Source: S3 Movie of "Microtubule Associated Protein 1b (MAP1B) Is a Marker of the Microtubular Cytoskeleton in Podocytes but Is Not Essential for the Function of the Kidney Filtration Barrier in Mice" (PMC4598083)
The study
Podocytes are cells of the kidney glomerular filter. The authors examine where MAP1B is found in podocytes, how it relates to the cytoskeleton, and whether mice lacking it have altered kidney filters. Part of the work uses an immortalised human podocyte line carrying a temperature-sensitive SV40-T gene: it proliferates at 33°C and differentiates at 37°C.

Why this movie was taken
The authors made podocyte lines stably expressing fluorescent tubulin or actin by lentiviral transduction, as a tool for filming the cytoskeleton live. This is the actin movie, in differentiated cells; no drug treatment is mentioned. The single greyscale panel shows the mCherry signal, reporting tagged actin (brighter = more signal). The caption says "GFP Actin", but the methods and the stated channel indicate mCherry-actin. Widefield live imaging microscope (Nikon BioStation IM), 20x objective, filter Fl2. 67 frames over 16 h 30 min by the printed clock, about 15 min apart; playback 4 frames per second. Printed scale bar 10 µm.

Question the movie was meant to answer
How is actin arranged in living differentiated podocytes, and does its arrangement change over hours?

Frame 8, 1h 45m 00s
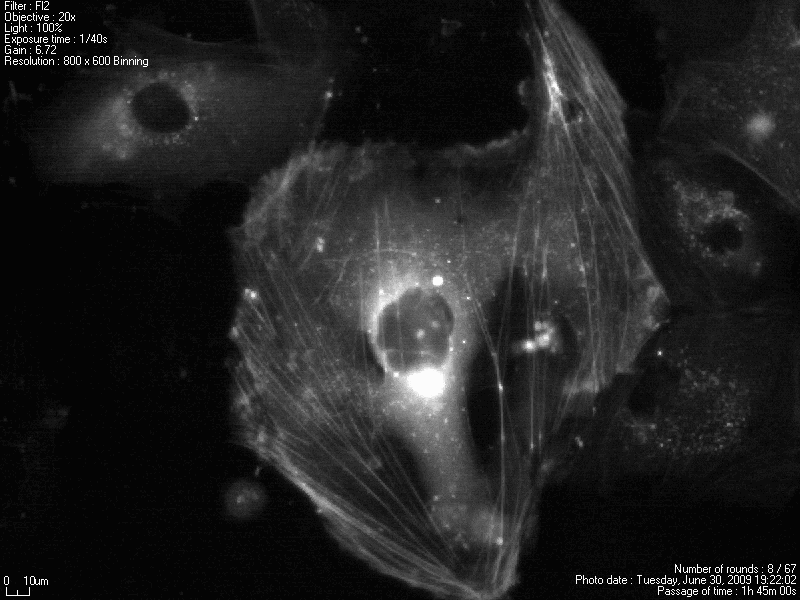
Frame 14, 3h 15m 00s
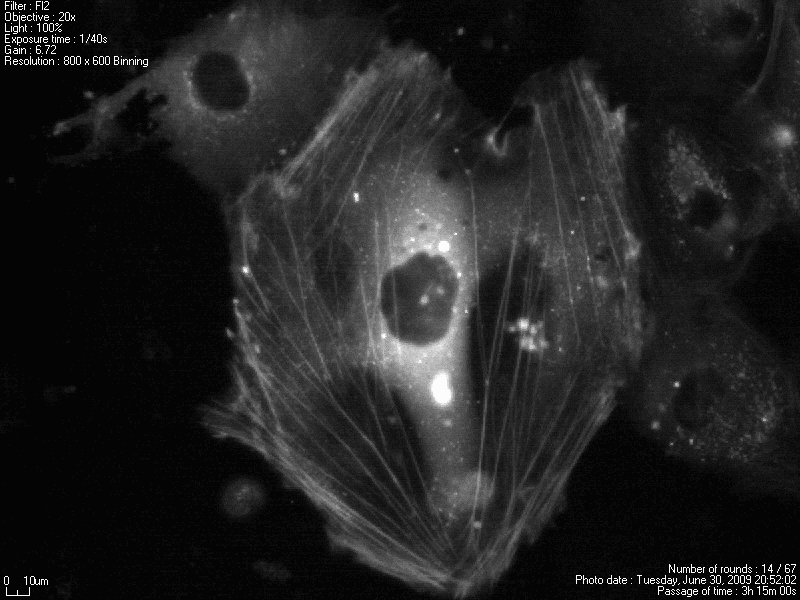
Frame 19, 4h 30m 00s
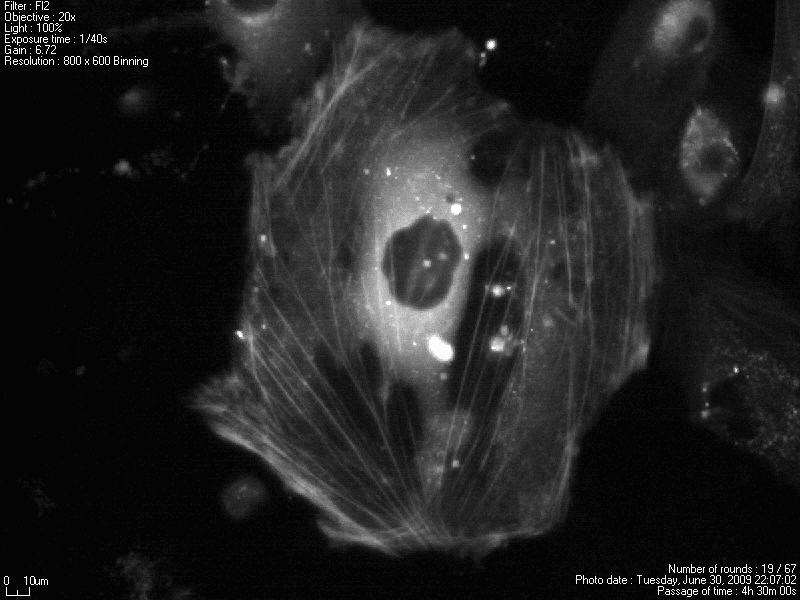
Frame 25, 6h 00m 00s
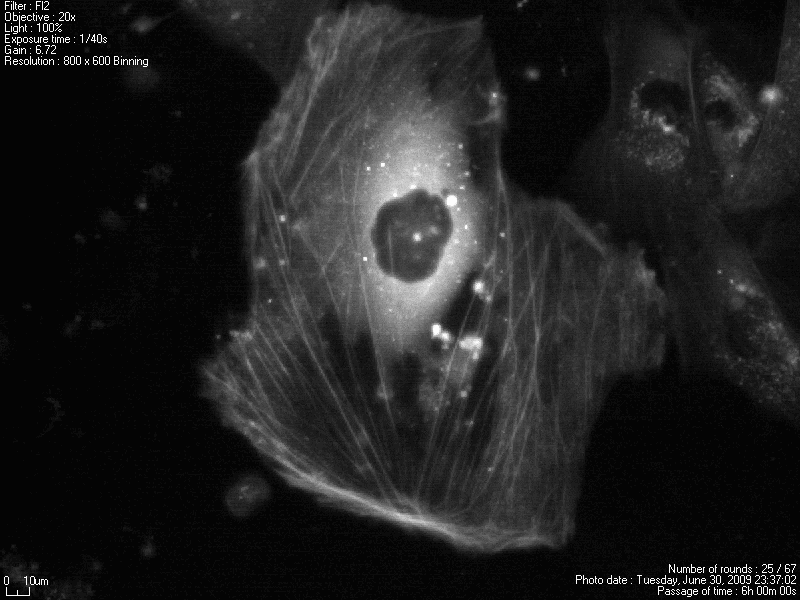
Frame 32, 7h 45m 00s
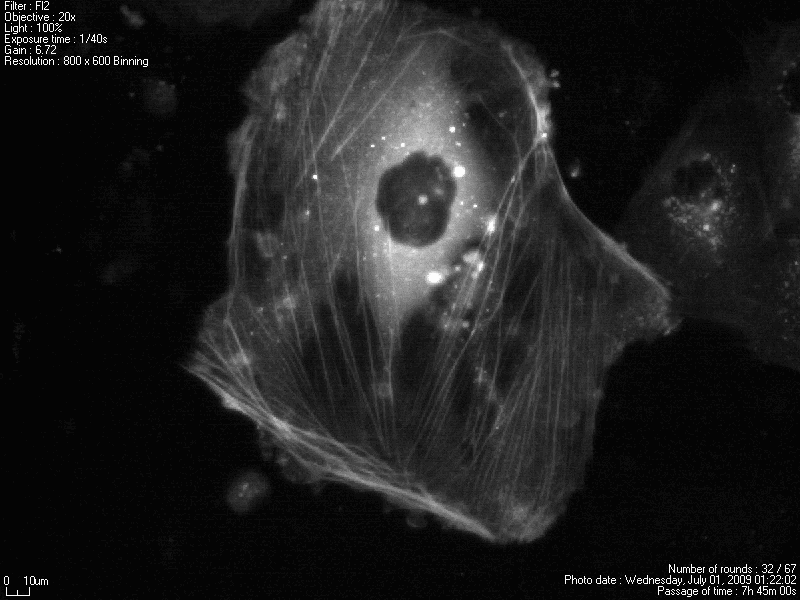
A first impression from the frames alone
Perinuclear bodies orbit the nucleus in one sense while marks inside the nuclear outline do not turn. Seen: relative to the nuclear centre, the compact bright spot moves from just beside the top of the nucleus (frame 8) to its side (frames 41-46), roughly 60 degrees by eye. A small dark dot (frames 10-25) drifts the same way and ends next to the spot. The mass below the nucleus first moves sideways, then shifts in the same rotational sense from about frame 25 to 41. The pair of faint spots inside the nuclear outline keeps nearly the same orientation, so the cytoplasm seems to slip around the nucleus rather than both turning together. The stress fibres beside the nucleus tilt in the same sense between about frames 19 and 42. Inference: a slow shear of the perinuclear cytoplasm may be coupled to the turning fibre field. Alternatively, a centrosome-linked aggregate may be repositioning as cell polarity changes. The notes report these bodies only as following the nucleus.

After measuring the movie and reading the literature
One patch slides past a podocyte's unturned nucleus
In one filmed kidney podocyte, a bright spot, a dark dot and two smaller specks slid clockwise along one side of a nucleus that ended almost unturned, while most other specks simply travelled with the nucleus, so this is a local movement of unknown cause and not an orbit of all the material around the nucleus.

The first reader proposed that bodies around this podocyte's nucleus orbit in one sense while the nucleus stays still, perhaps because the cytoplasm shears with the turning stress fibres. I outlined the nucleus in every frame before the cell collapsed and measured all angles from its centre. Everything below concerns one cell.

What came out against the claim comes first. Excluding the bright spot, 11 puncta could be followed after frame 17: 4 moved clockwise, 3 counterclockwise and 4 hardly at all, and 9 of 11 travelled with the nucleus. A rigid rotation explains 3% of puncta motion, with a confidence interval including zero. An earlier count leaned clockwise, 9 to 3 of 19, but had not excluded the spot itself. The mass below the nucleus first moves counterclockwise, then breaks up and meets another cluster, so its later shift is not a safe track.

What stands is local. The bright spot moves 59 degrees clockwise from frame 17 to 46, in two steps with stalls. A dark dot next to it moves 56 degrees between frames 9 and 27, and two puncta on the same flank follow in frames 32-46. The nucleus swings about 10-12 degrees clockwise and returns, so its net turn is a few degrees. Fibres below right tilt clockwise from 5 to 47 degrees, and those on the left also tilt clockwise.

I tested two causes. If the nucleus simply overtook a passive spot, each step should follow nuclear travel; instead prediction and observation are anticorrelated. If the spot were coupled to the fibres, their changes should match; the two angles rise together over time (correlation 0.94), but their increments over 1-5 frames are uncorrelated or negative. What remains is local transport of one patch. A centrosome-linked aggregate is possible, but no marker in this movie can test it, and the cause stays open.

The pattern is not repeated in the two tubulin movies, a weak test. In S1 the nucleus itself swings by about 100 degrees in 30 minutes beside a nearly still dark dot; in S2 the nucleus tilts slightly and no body orbits.

The paper does not report this. The nearest opened paper shows nuclei following swirling actin (PMC6432717); another shows nuclei rotating with circulating cytoplasm (PMC12387757). A tilting fibre field beside an unturned nucleus is the only mildly unusual element, and it rests on one cell that later collapsed.

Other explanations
1) Passive overtaking: the nucleus moves up past a spot that lags (about 15%). FOR: net directions agree, and angle stalls in f28-34 and f42-46 when both move equally. AGAINST: tested and failed. A spot fixed to the dish should turn about 103-110 deg; it turned 58-59, and step-by-step prediction and observation are anticorrelated (r -0.24, -0.49, -0.61 at lags 1, 2, 4; circular-shift p 0.79-0.89), and 9 of 11 other puncta do not lag. 2) Shear of the whole perinuclear cytoplasm coupled to turning fibres (about 10%). FOR: fibres tilt clockwise; raw correlation of spot and below-right fibre angle 0.94. AGAINST: both simply rise with time; increments are uncorrelated below right (rho about 0.10, p 0.57-0.61) and negative below left (-0.24 to -0.39); puncta split 4/3/4. 3) Centrosome-linked aggregate: a possible form of the best explanation, not separable without a marker. 4) Nuclear rotation (<5%): the net turn is only a few degrees. 5) Centring, drift or focus artefact (<3%): outline area mostly stable, shift is tens of pixels, and neighbouring puncta do not shift with it. 6) Early change before the collapse at f48-49 (about 7%): untested; motion starts about 7.5 h earlier.

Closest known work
Nearest, PMC6432717 (opened): in fibroblasts on round islands and latrunculin-treated keratinocytes, actin swirls in one sense and the nucleus rotates with it. Same: actin bundles tilt one way over hours. Differs: unconfined podocyte, nucleus ends unturned, screen handedness unverified. PMC12387757 (opened): isolated Caco-2 nuclei rotate clockwise about 50 deg/h with cytoplasm circulating in the same direction; here about 8 deg/h, one flank only. PMC9120458 (opened): moving dorsal actin cables carry the nucleus while ventral stress fibres are immobile; no comparable juxtanuclear slip in the passages read. PMC8043254 (seen in search 34, not opened): dorsal cables position nuclei. Left as new: only one cell's combination of a tilting fibre field, an unturned nucleus and a sliding patch.

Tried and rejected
My first reading, that the nucleus passively overtakes a lagging spot, was tested and rejected as the main cause. First nuclear segmentation drifted off the cell, replaced by an outline checked by eye. The static-blob drift estimate was contaminated by the cell edge and not used. Sector registration gave low correlations (median about 0.4-0.7) and scattered signs; f31-47 leaned clockwise on the right and bottom (+13 to +31 deg). Pure rotation, pure translation and combined fits each explained 12% or less. S1 nucleolus angles can swap; only the frame 5-7 swing, confirmed by eye, is used. A check was a syntax error.

